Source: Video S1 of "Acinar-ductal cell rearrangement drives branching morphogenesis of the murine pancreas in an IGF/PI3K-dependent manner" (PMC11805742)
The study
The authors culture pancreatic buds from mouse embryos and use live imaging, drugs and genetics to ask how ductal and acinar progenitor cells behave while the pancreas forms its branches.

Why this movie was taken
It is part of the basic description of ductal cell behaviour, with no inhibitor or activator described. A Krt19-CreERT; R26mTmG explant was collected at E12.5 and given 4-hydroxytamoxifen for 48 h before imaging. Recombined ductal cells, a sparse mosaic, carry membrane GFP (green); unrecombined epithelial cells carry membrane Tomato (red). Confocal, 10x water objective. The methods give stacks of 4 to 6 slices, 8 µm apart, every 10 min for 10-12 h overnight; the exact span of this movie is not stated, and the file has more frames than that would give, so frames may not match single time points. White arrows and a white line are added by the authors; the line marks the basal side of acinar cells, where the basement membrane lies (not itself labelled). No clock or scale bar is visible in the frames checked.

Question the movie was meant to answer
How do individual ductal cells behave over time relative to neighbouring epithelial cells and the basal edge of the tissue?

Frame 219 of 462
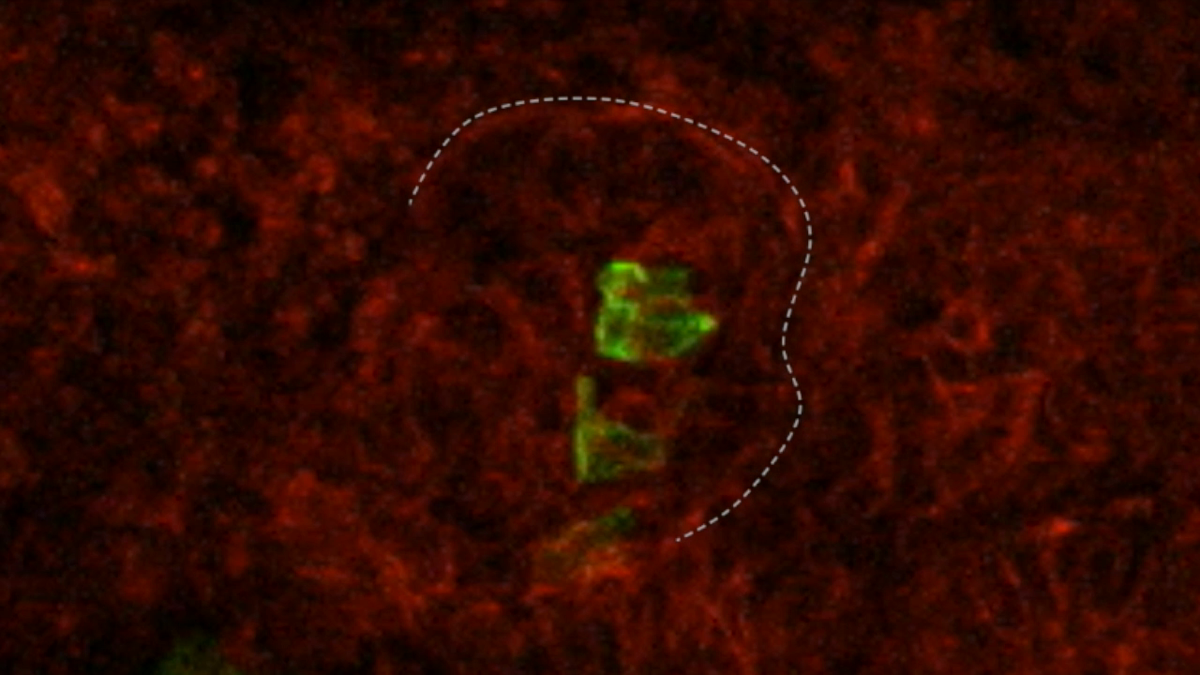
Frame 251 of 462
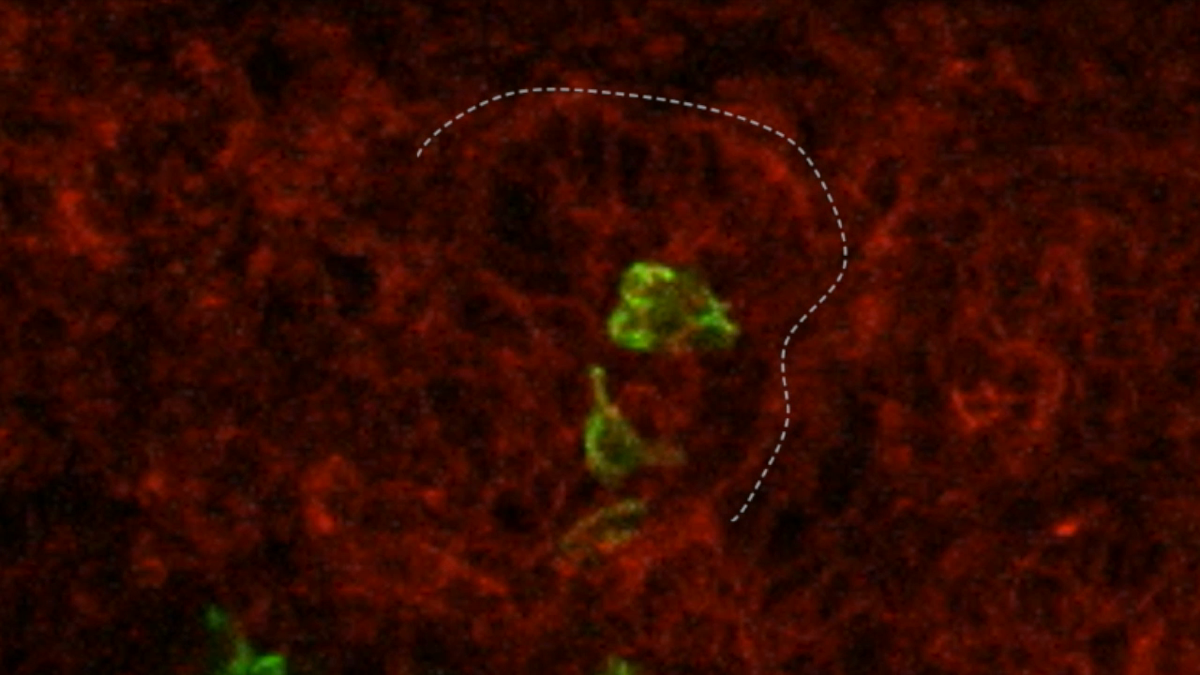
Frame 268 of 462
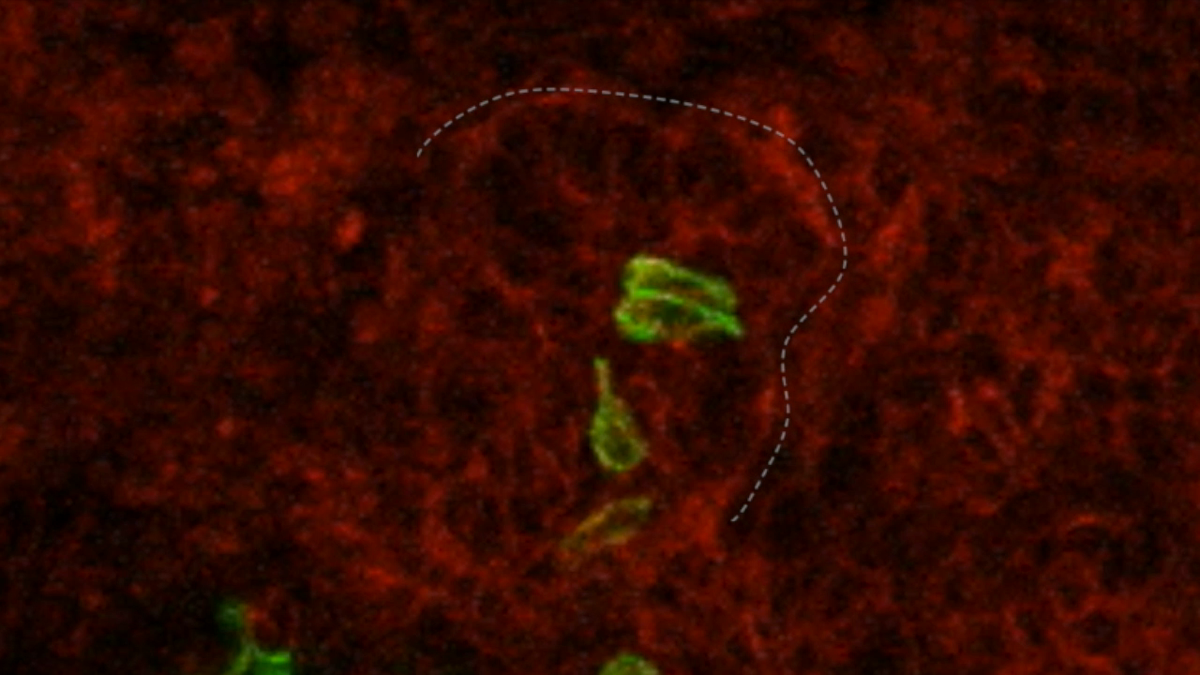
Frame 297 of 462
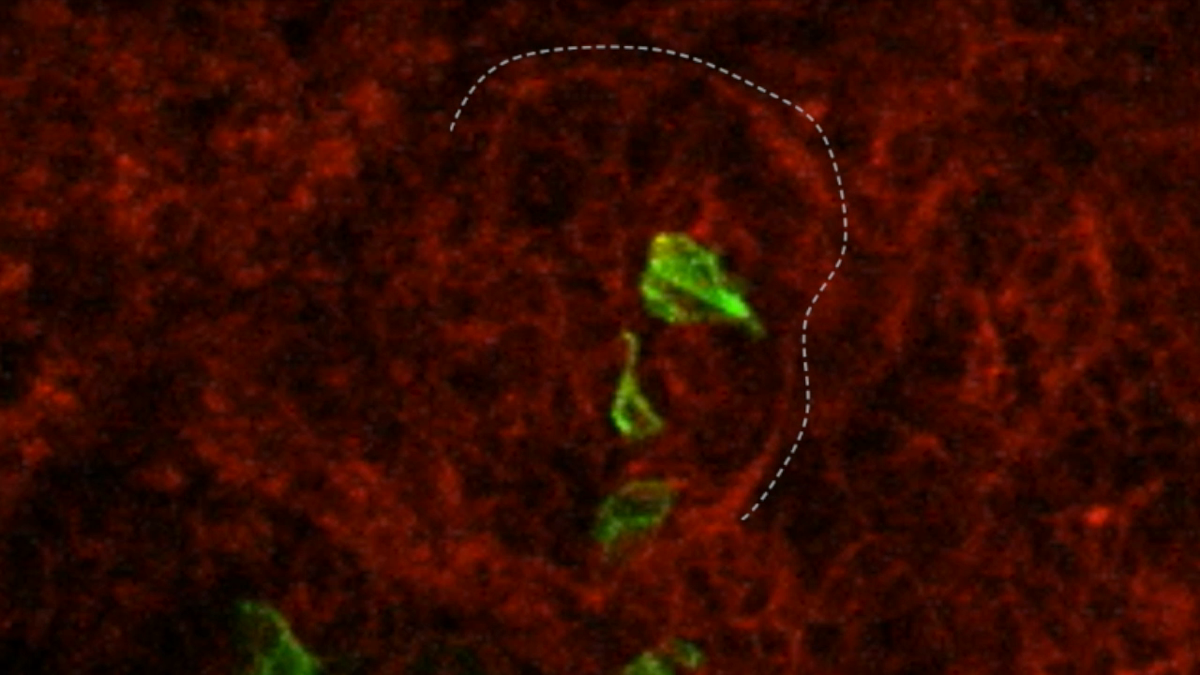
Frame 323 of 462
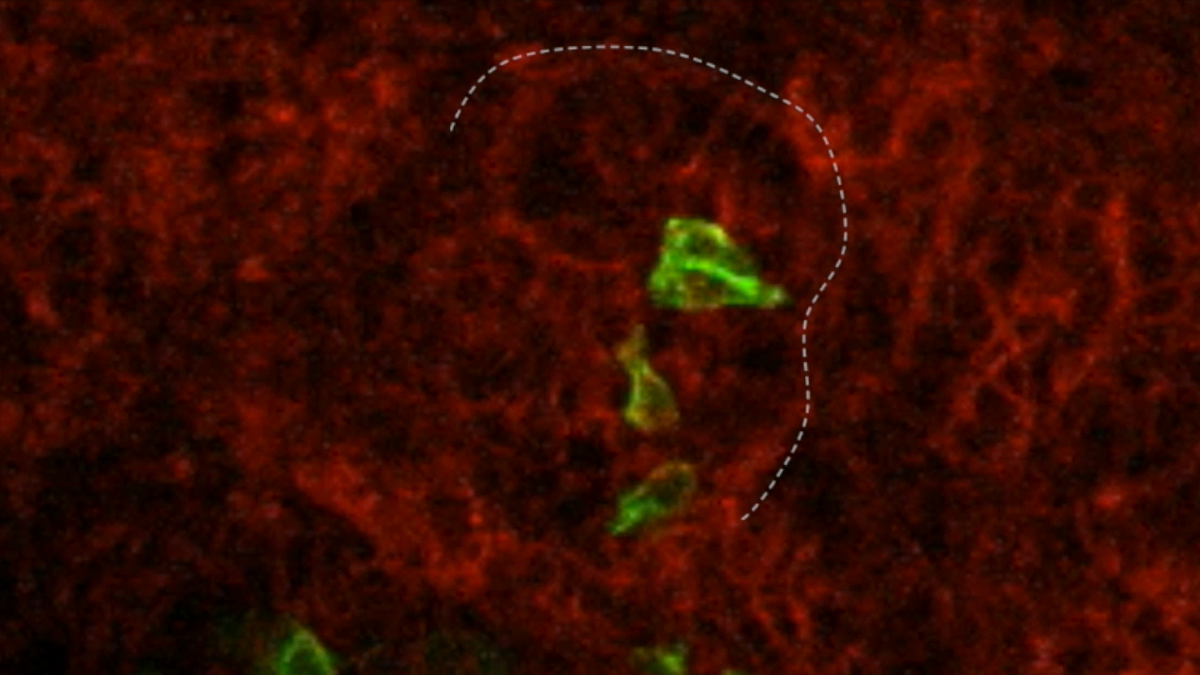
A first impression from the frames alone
A straight file of ductal cells bends into a crescent around the new lower lobe. Seen: through about frame 219 the pair, trailing and rearmost cells lie nearly in one straight row, the rearmost slightly on the side away from the flank. From about 297 the rearmost cell shifts to the flank side of the trailing cell, by roughly half the original cell's length by eye. At 435-462 the three form an arc open toward the flank, and the Tomato-positive arc nearly completes a ring. Uniform drift cannot bend a file. Inference: ductal cells may be redistributing along the inner margin of a forming lobe, marking its border before it separates. Alternatively the lobe swells or rotates and displaces the trailing cell. The notes followed the pair and did not describe this collective change.

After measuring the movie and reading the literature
Three labelled duct cells shift into an arc
In one cultured embryonic pancreas, three sparsely labelled duct cell positions slowly go from a straight row to a shallow arc as a cleft forms nearby, but the sideways shift is only about 3 micrometres, its early part coincides with one cell coming into view, and its cause cannot be told from this movie.

What cannot be tested comes first. The movie has one labelled row beside one lobe, no depth information and no matched lobe that fails to split. It cannot show why the row bends.

The first reader said that three ductal positions, a pair at the cleft, a trailing cell and a rearmost cell, go from a straight row to a crescent around the lower lobe. In this one row that is broadly right. The file contains 38 distinct images about 10 min apart. The angle was near zero at frames 137-187, 17 degrees by frame 225, 25 at frame 300 and 45-53 at the end. The shift is small: about 36 pixels, or 3 micrometres, less than the 8 micrometre slice spacing. The row was already bending before frame 219.

Two measurements narrow it. While the early bend develops, the rear cell's visible area triples, so some early change may be a different slice through the same cell. The later increase occurs at roughly stable area. Second, tissue beneath the rear cell moved about 95 pixels sideways and the flank 50-70; the rear cell moved 103 and the trailing cell 71. The rear cell nearly rides with its tissue, and relative to that tissue it is the trailing cell that moves inward. Relative to the flank the rear cell does approach. The reader's statement that the rearmost cell shifts therefore depends on the reference.

Is such a change ordinary? In the DMSO part of Video S7, 2 of 4 overlapping triplets changed by 36 degrees or more, but both share two cells; the other two changed by 7 and 5 degrees. None of 6 LY294002 triplets and not the single BpV(pic) triplet reached it. So an equal change can occur in an untreated explant without an annotated cleft, but I cannot say it is common. Single cells in the paper's DMSO explants typically move about 7-10 micrometres in two hours, more than the shift here.

The source paper prints these cells at 0, 60 and 120 minutes in Fig. 1A without describing their arrangement, and states that terminal ductal cells rearrange into a single layer separating new acini. That is the nearest known result; what is left is the measured geometry of one row.

My reading is known ductal rearrangement with some passive deformation and change of focal plane, at about 0.55. That is inference. Border marking before separation remains possible at about 0.12, with nothing here that tests it directly.

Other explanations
1. Ductal cells actively redistribute along the inner margin of a new lobe (first reader). For: the arc faces the lobe; the paper says ductal cells rearrange into a single layer separating new acini; large bends were uncommon in the background count (2 of 11). Against: one row, sparse labelling (6.2% of epithelial cells), no 3D, rear cell hardly moves relative to tissue under it. 0.17.
2. Focus or projection is the main cause. For: rear area triples at tp18-23 and the shift is below the 8 um z-step. Against: the later bend continues at roughly stable area. 0.2 as main cause; it probably contributes to the first 20-25 deg.
3. A different cell takes the rear position. A check shows a continuous body from about tp12 to tp37, so unlikely after frame 219; identity before tp12 is unclear. 0.05.
4. Uniform drift or display scaling. Cannot change relative positions; 0.03.

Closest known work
Nearest: PMC11805742 (source, opened): same cells in Fig. 1A and a general claim of ductal rearrangement into a layer between new acini. Left as new: only the measured bend of this one row.
PMC4364879 (passages opened): live pancreatic explants with very motile epithelial cells, daughters up to 64 um apart in 24 h; no acinar cleft geometry.
PMC2801489 (passages opened): epithelial mass reorganising into polarised monolayers; no labelled ductal row.
PMC6085117 (not opened, abstract opening only): clonal tracing of ductal bifurcation.

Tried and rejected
Weighted centroids were noisy for the dim rear cell, so I used silhouettes at three thresholds with hand-set gaps. An automatic gap search failed. A single registration window was rejected because windows disagreed by tens of px. My earlier wording that the bend is no larger than ordinary shuffling rested on one triplet; a check gave 2 of 4 in DMSO and 0 of 7 in drugs, so I withdrew it. In a check the printed medians, and totals of 5, 7 and 2, include one static set of marks per condition (identical spacing 91, 94, 185 px, zero change) that I took as the legend and removed. The a check seeded track jumps at frame 237, so I used it only to frame 229.

